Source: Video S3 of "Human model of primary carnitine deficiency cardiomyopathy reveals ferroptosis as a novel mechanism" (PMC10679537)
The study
The authors model the heart disease of primary carnitine deficiency, caused by mutations in SLC22A5, which encodes the carnitine transporter OCTN2. They edit human induced pluripotent stem cells with CRISPR-Cas9, differentiate them into cardiomyocytes and cast these in fibrin as engineered heart tissues (EHTs) between two flexible silicone (PDMS) posts. They compare an isogenic control, the N32S mutation and a full knockout.

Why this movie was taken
It is the example for the knockout, OCTN2 (−/−), one of three movies, one per genotype. A single EHT is filmed in greyscale by the video-optical system used for force analysis, without electrical pacing. There is no fluorescent marker. One panel; scale bar 1 mm. Culture day, frame interval and real duration are not stated for this movie; many frames are repeats.

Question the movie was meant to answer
How does an EHT of this genotype move on its own, and what are its shape and length at rest?

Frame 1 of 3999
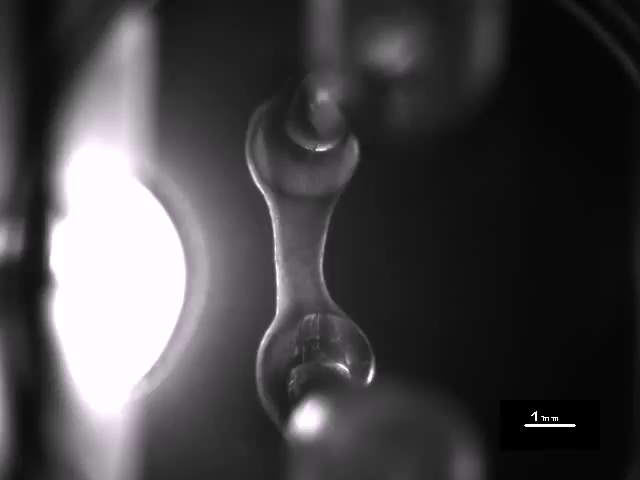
The tissue is a strip of human iPSC-derived cardiomyocytes, probably OCTN2 knockout, that has remodelled its fibrin gel into a cable between two flexible silicone posts. It already bears tension: its free edges curve inward to a waist about 0.9 mm wide, while broad ends, about 2 mm across, wrap the posts, whose facing edges lie roughly 4 mm apart. That shape is expected when cells compact a gel against fixed anchors, and the tissue's passive tension probably balances the posts' elastic recoil.

In such tissues, spontaneous action potentials spread through gap junctions, calcium enters and is released from the sarcoplasmic reticulum, and the sarcomeres shorten together. The posts bend inward, then recoil during relaxation, so post displacement reports force.

OCTN2 imports carnitine, which carries long-chain fatty acids into mitochondria as acylcarnitines. Without it, cardiomyocytes should oxidise less fat and may accumulate lipid, which could weaken contraction or disturb rhythm. Neither metabolism nor lipid is visible here; the unpaced movie tests only the mechanical outcome.

The strip is intact and anchored at both ends, but a single frame cannot show whether it is relaxed or mid-beat. Its resting length must come from the longest position between beats.

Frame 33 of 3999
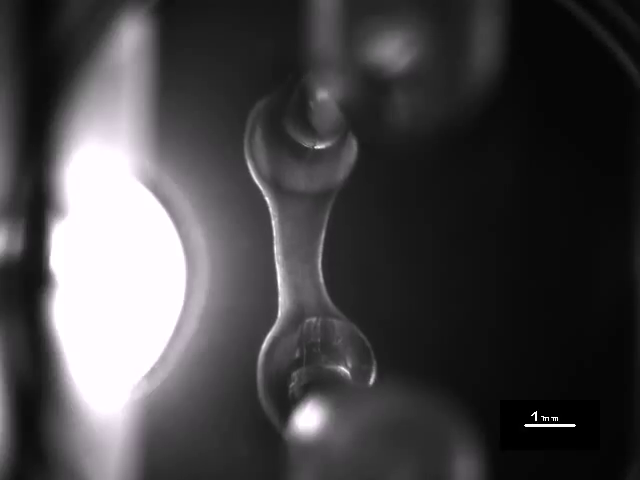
The tissue finishes a spontaneous contraction and then relaxes. Its two ends draw slightly closer at first, hold near that shortest position, then move apart as the posts recoil. By the end of the interval the posts are roughly 0.1 mm farther apart than at the start, a few percent of the strip's length. Frame 1 therefore caught the strip already shortened, near the end of its pull, so the roughly 4 mm gap I gave was not the resting length.

Both ends move along the long axis and the strip keeps its form, as expected if the cardiomyocytes shorten and relax together. Underneath, SERCA and the sodium-calcium exchanger are probably clearing cytosolic calcium, so cross-bridges detach and the elastic posts re-stretch the tissue.

Without OCTN2 this strip, if it is the knockout, still beats unpaced. Lengthening may not be complete, and repeated frames prevent a relaxation rate from being read.

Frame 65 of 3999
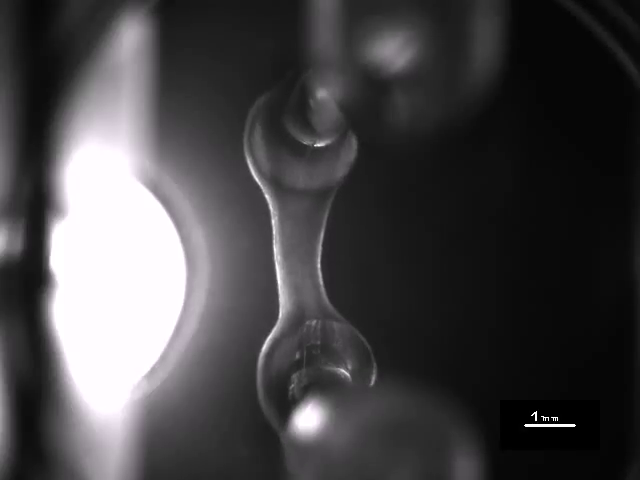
The tissue completes its relaxation and settles into what looks like diastole. The posts move apart by roughly another 0.1 mm, almost all of it in the first half of the interval, and then creep by only about 0.01 mm. The previous note was right to suspect that lengthening was incomplete, and this plateau is the best candidate so far for resting length. A later, longer position could still displace it.

The slowing is expected as cytosolic calcium falls, the last cross-bridges detach, and the recoiling posts meet growing resistance from the stretched cells and matrix. Slow calcium removal and viscoelastic drag could both shape such a tail, and post motion alone cannot separate them.

The waist slims by several percent as the strip lengthens, as a tissue of constant volume should, and it stays incurved at rest, so it probably still carries passive tension when active force is low. No new beat starts here: the cardiomyocytes are apparently between spontaneous firings. Whether the missing OCTN2 affects this relaxation cannot be judged without the control.

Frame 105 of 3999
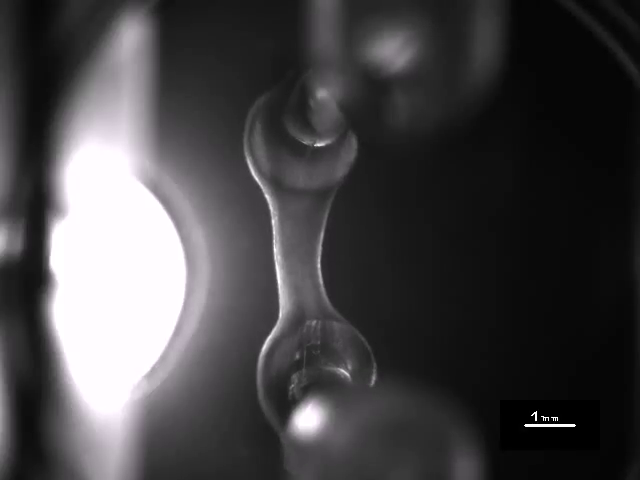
The tissue stays in diastole: the posts creep apart by no more than about 0.005 mm, the waist holds at about 0.9 mm, and no part of the strip twitches on its own. This steady position strengthens the case that the plateau is the resting length, and relaxation is essentially complete.

The balance is now probably static, with post recoil matched by passive tension from matrix and cells plus any residual cross-bridge tone. The stillness does not mean electrical silence. Spontaneously active cardiomyocytes can drift toward threshold between beats through HCN pacemaker current and spontaneous calcium release, and such a drift would move nothing here. A weak inward-rectifier current is often added to that list, but in other engineered heart tissues that current and the resting potential came close to those of adult human heart (PMC5918194), so it cannot be assumed.

The quiet strip gives no sign of uncoordinated local contractions in this interval. The length of the pause cannot be turned into a beating rate, because many frames are repeats, nor can it be attributed to OCTN2 loss.

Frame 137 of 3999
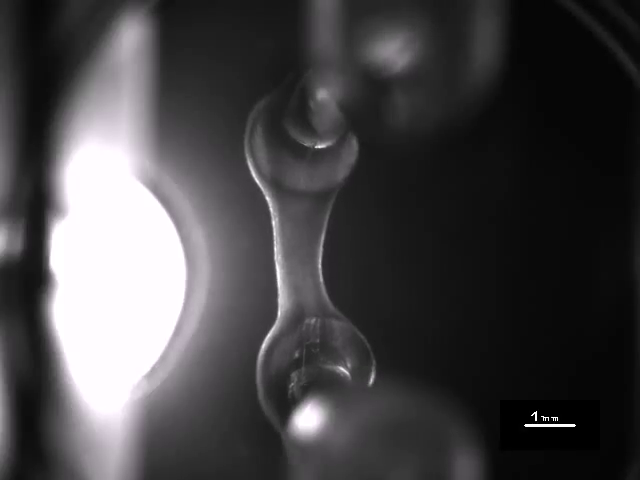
The tissue ends its pause and starts a new spontaneous contraction. It holds its resting position for most of the interval, then in the last few frames both ends begin to draw inward together, bringing the posts about 0.12 mm closer. That is about half of the 0.25 mm recovered from peak to rest during the last relaxation, so this is the rising phase of a beat rather than its peak.

A pacemaking group of cells has presumably reached threshold, and the action potential has spread through gap junctions. Calcium entering through L-type channels and released from the sarcoplasmic reticulum would then bind troponin and let cross-bridges cycle. Both ends join in without an obvious local twitch, which suggests good coupling, although electrical spread may be too quick to see here.

The plateau now lies between two beats, which firmly supports it as the diastolic length. The knockout, if this is it, can fire repeatedly without pacing; its regularity remains unknown.

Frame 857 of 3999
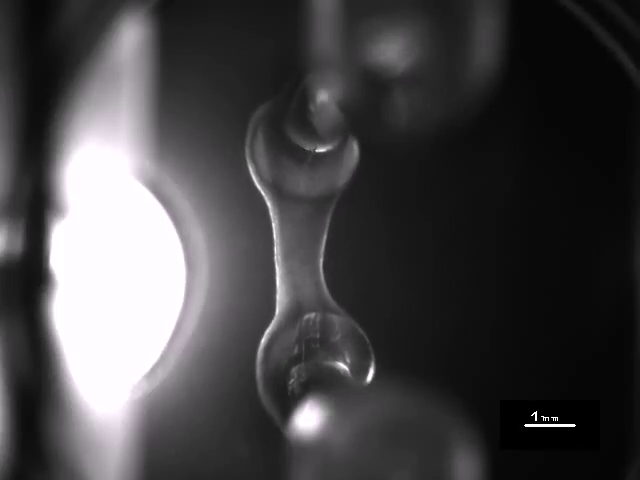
The tissue keeps beating spontaneously and has just passed the peak of a contraction, with its resting state unchanged. It makes six contractions in this interval, counting the one already under way, spaced a nearly constant 139 to 140 frames apart. In each, the posts draw in by about 0.25 mm, about 6% of the gap, and the waist thickens by about 0.06 mm as the strip shortens. Shortening takes roughly 20 frames and re-lengthening nearly twice as long; diastole fills about 60% of the cycle.

Since the strip returns to the same length and a waist of 0.9 mm, there is no visible build-up of diastolic tension. Calcium removal is probably sufficient to reset the cross-bridges between beats.

Repeated contraction requires continuing ATP supply. iPSC-derived cardiomyocytes use mainly glucose, although those in engineered heart tissue oxidise more fat and glycolyse less than flat cultures do (PMC8032667). Glucose may therefore sustain this strip despite poor carnitine uptake, if it is the knockout, but the loss could matter more here than in a dish. Reduced force remains possible without the control for comparison.

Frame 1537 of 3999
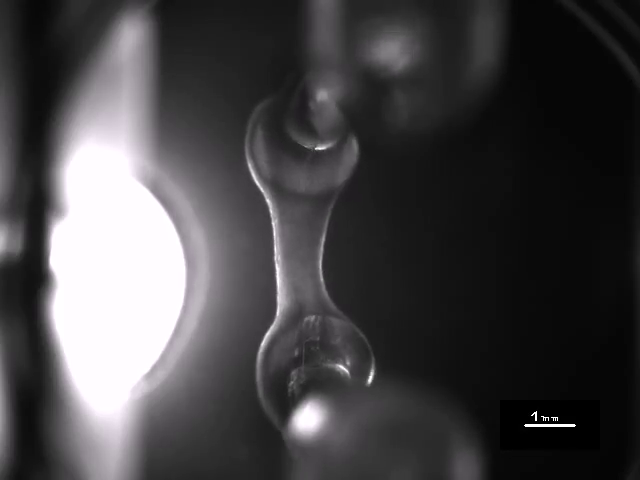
The tissue keeps its spontaneous beating with no visible change in state. It relaxes and then starts five more contractions, 139 to 141 frames apart. Each has a short rounded peak, a steady re-lengthening over about 35 frames with a small slow tail, and a rest of more than half the cycle. The current frame catches the fifth pull rising, roughly 0.18 mm into an excursion of 0.25 mm.

The excursion repeats within a few micrometres from beat to beat, and the waist returns to about 0.9 mm. The contractile cells show no obvious fatigue, the strip no progressive diastolic shortening, and the ends no slipping on the posts.

So constant a spacing, with no beat missed or added, points to a single dominant pacemaking group and steady calcium cycling, though the true interval needs real time. If this is the knockout, OCTN2 loss does not prevent sustained, coordinated beating here; any defect in force or fat oxidation needs the control or metabolic measurements.

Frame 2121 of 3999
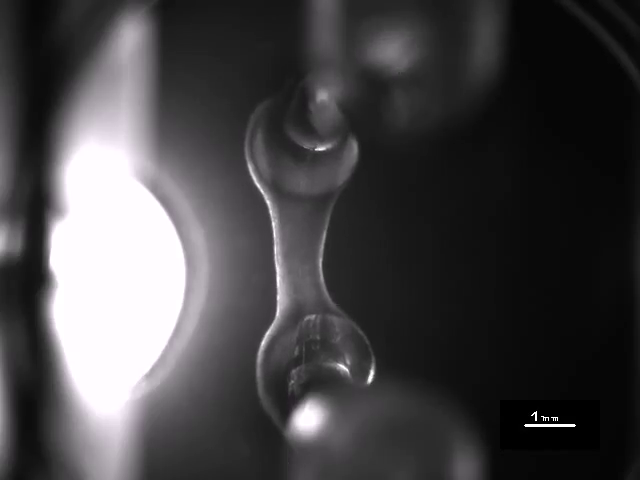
The tissue keeps the same spontaneous beat, and its mechanical state has not visibly changed. Four more contractions follow, 139 to 142 frames apart, each drawing both ends inward by 0.25 mm and each followed by a rest of about 60% of the cycle with no local twitch. The current frame catches the fourth already relaxing: about 30% of its shortening has been given back.

The cardiomyocytes shorten against posts that resist more as they bend, so similar excursions mean similar peak force, provided post stiffness is constant. Peak shortening is rounded, staying within a tenth of its maximum for about a tenth of the cycle, before the slower recoil. Calcium probably stays high enough to keep cross-bridges cycling for that time, with slow detachment possibly shaping the fall.

ATP supply therefore seems to meet the demand of this spontaneous work against an elastic load; a reduced fat-oxidation reserve, if this is the knockout, might show only under faster pacing or limited glucose.

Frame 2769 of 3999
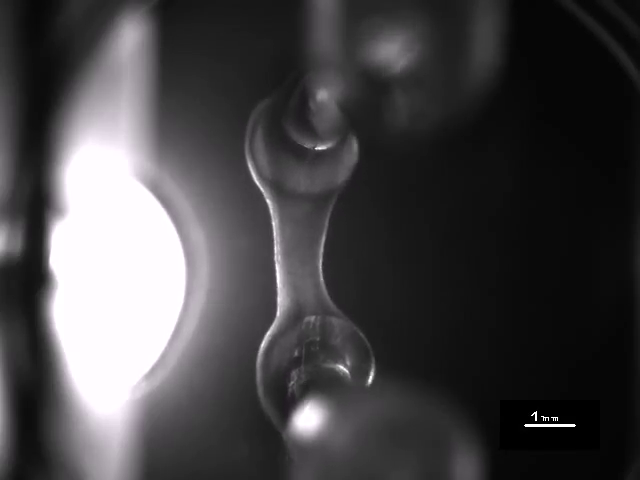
The tissue breaks its even rhythm once: after relaxing fully, it contracts again only about 105 frames after the previous beat instead of about 140. The early beat cuts diastole short, yet it reaches the usual 0.25 mm and relaxes at the usual pace. The next beat follows after about 144 frames, so there is no full compensatory pause, and the spacing then returns to 140 to 141.

An early firing that reset the dominant pacemaker would give this pattern; whether it came from the pacemaking cells themselves or from a triggered depolarisation elsewhere cannot be seen. The full-sized early beat suggests that excitability and releasable calcium had already recovered. Frames dropped during a still diastole would look similar, so the rhythm disturbance is probable, not certain.

The current frame catches both ends mid-pull, roughly two thirds of the way into another full excursion. Resting length and the 0.9 mm waist are unchanged, without sign of rising diastolic tension or fatigue. One early beat in one tissue cannot be assigned to OCTN2 loss.

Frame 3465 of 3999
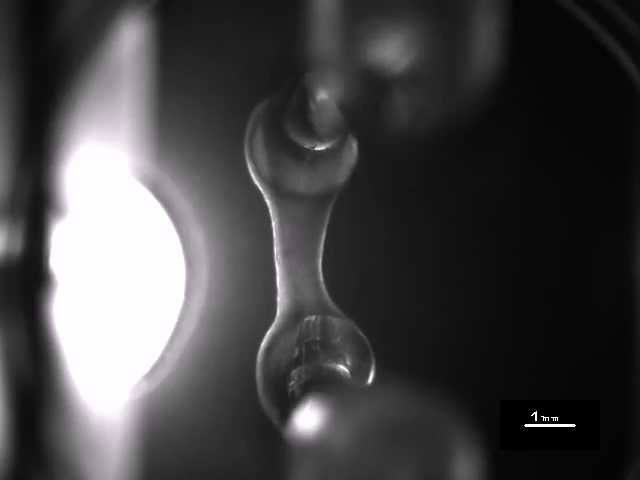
The tissue is still beating with the same mechanics, and the current frame catches it relaxing. Both ends sit near their positions in the previous note, but that was a pull and this is recoil: the strip has regained about 40% of a 0.25 mm shortening. Calcium is probably falling and cross-bridges detaching while the bent posts return stored elastic energy.

The rhythm has become a little faster and less even. Five new beats start in this interval, and their spacings run about 135, 139, 130, 134 and 132 frames, where the first part of the movie stayed at 139 to 142. The pacemaking cells probably reach threshold slightly sooner and more variably; HCN current, calcium-clock release or slow warming could do this. Warming does speed iPSC-derived cardiomyocytes in other work (PMC10098744). Altered frame repetition could mimic it.

Unchanged excursion, resting length and waist argue against fatigue or contracture: the extra beats come out of diastole, not from a weaker or shorter contraction. Any OCTN2 effect on force still needs the control.

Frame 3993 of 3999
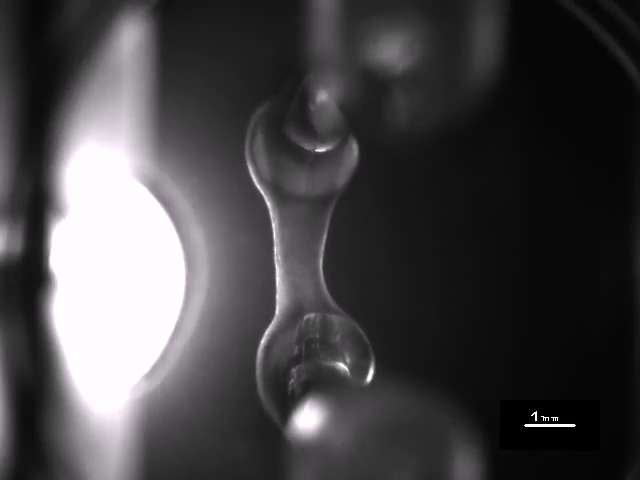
The tissue ends the movie just past the peak of a contraction, still pulling the posts about 0.2 mm inward as it begins to relax. It finishes the previous relaxation and then starts four more beats, each drawing both ends together by 0.25 mm and each followed by a rest of more than half the cycle without a local twitch. At this moment post recoil is starting to exceed cross-bridge force.

The four spacings are about 139, 132, 132 and 130 frames, so the pacemaking cells are firing slightly faster than the initial 140, with some beat-to-beat variation, unless repeated frames distort the count. No further early beat appears.

Resting length, waist and excursion are unchanged, so no fatigue, contracture or progressive remodelling appears. If this is the knockout, OCTN2 is dispensable for coordinated spontaneous beating here; reduced force or slowed relaxation would show only against the control.

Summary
Human iPSC-derived cardiomyocytes, probably OCTN2 knockout, have compacted fibrin into a strip anchored to two elastic posts. Spontaneous excitation probably spreads through gap junctions and raises calcium, so that sarcomeres shorten together. The posts store elastic energy and re-lengthen the strip as cross-bridges detach.

The strip starts shortened at frame 1, is at rest by frame 105, pulls again near frame 137 and is just past a peak at frame 3993. It makes 30 contractions, counting the one already under way at the start, and each completed one ends at the same diastolic length. Beats come 139 to 142 frames apart until about frame 2100. One then comes after only about 105 frames, near 2200, followed by 144; from about frame 2770 the spacing falls to 130–139 and varies more. Excursion stays at 0.25 mm throughout, including the early beat, so neither fatigue nor contracture is visible.

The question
The tissue beats on its own: both ends draw inward together by about 0.25 mm, roughly 6% of the post gap, rising in about 20 frames and relaxing over about 35, then rest for about 60% of the cycle. At rest (frame 105) it is an intact, incurved strip with a waist near 0.9 mm, broad ends just over 2 mm across, about 4.3 mm between the facing post edges and a free neck of about 2.6 mm. At peak the gap is about 4.1 mm and the waist about 0.06 mm wider.

The companion movies, whose genotypes are also inferred from file order, give a comparison. The probable control moves about 0.8 mm per beat and the probable N32S about 0.5 mm, against 0.25–0.27 mm here. Their necks at rest are about 4.8 and 3.4 mm, and their contractions last about 27 and 29 frames at half height, against 33 here. This strip is therefore the shortest, moves least and contracts longest. Less motion against similar posts would mean less force, and the longer beat could reflect slower calcium removal or cross-bridge detachment.

The movie answers clearly for pattern of motion and resting shape, and approximately for length. Beat rate and velocities need real time, force needs post stiffness, the durations assume one frame rate for all three movies, and one tissue per genotype cannot establish an effect.

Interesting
1. One beat near frame 2200 comes early at full size, without a full compensatory pause. A premature beat that reset the pacemaker could explain it, but so could an edit or dropped frames. Delayed afterdepolarisations occur in iPSC-derived cardiomyocytes that lack VLCAD, where long-chain acylcarnitines accumulate (PMC7883678). Without carnitine import acylcarnitines should instead be scarce, so calcium or lipid overload is the likelier metabolic route if there is one. Confidence is high in the short interval, low in arrhythmia. Original timestamps with simultaneous calcium or voltage imaging would decide.

2. Beat spacing shortens and becomes less even late in the movie while excursion and beat shape hold. Pacemaker cells may be speeding up through warming, HCN current or calcium cycling; altered frame repetition could mimic this. Confidence is moderate in the spacing, low in the cause. Longer timestamped recordings at controlled temperature, with ivabradine, would test it.

3. The narrowest part lies off-centre, toward one post, and the ends shift about 0.03 mm sideways in opposite directions as they shorten. Uneven compaction or fibre alignment could make the pull oblique, as could casting or post geometry. Confidence is good in the motion, low in the cause. Strain mapping, then sarcomere and nuclear staining across replicate EHTs of each genotype, would test it.

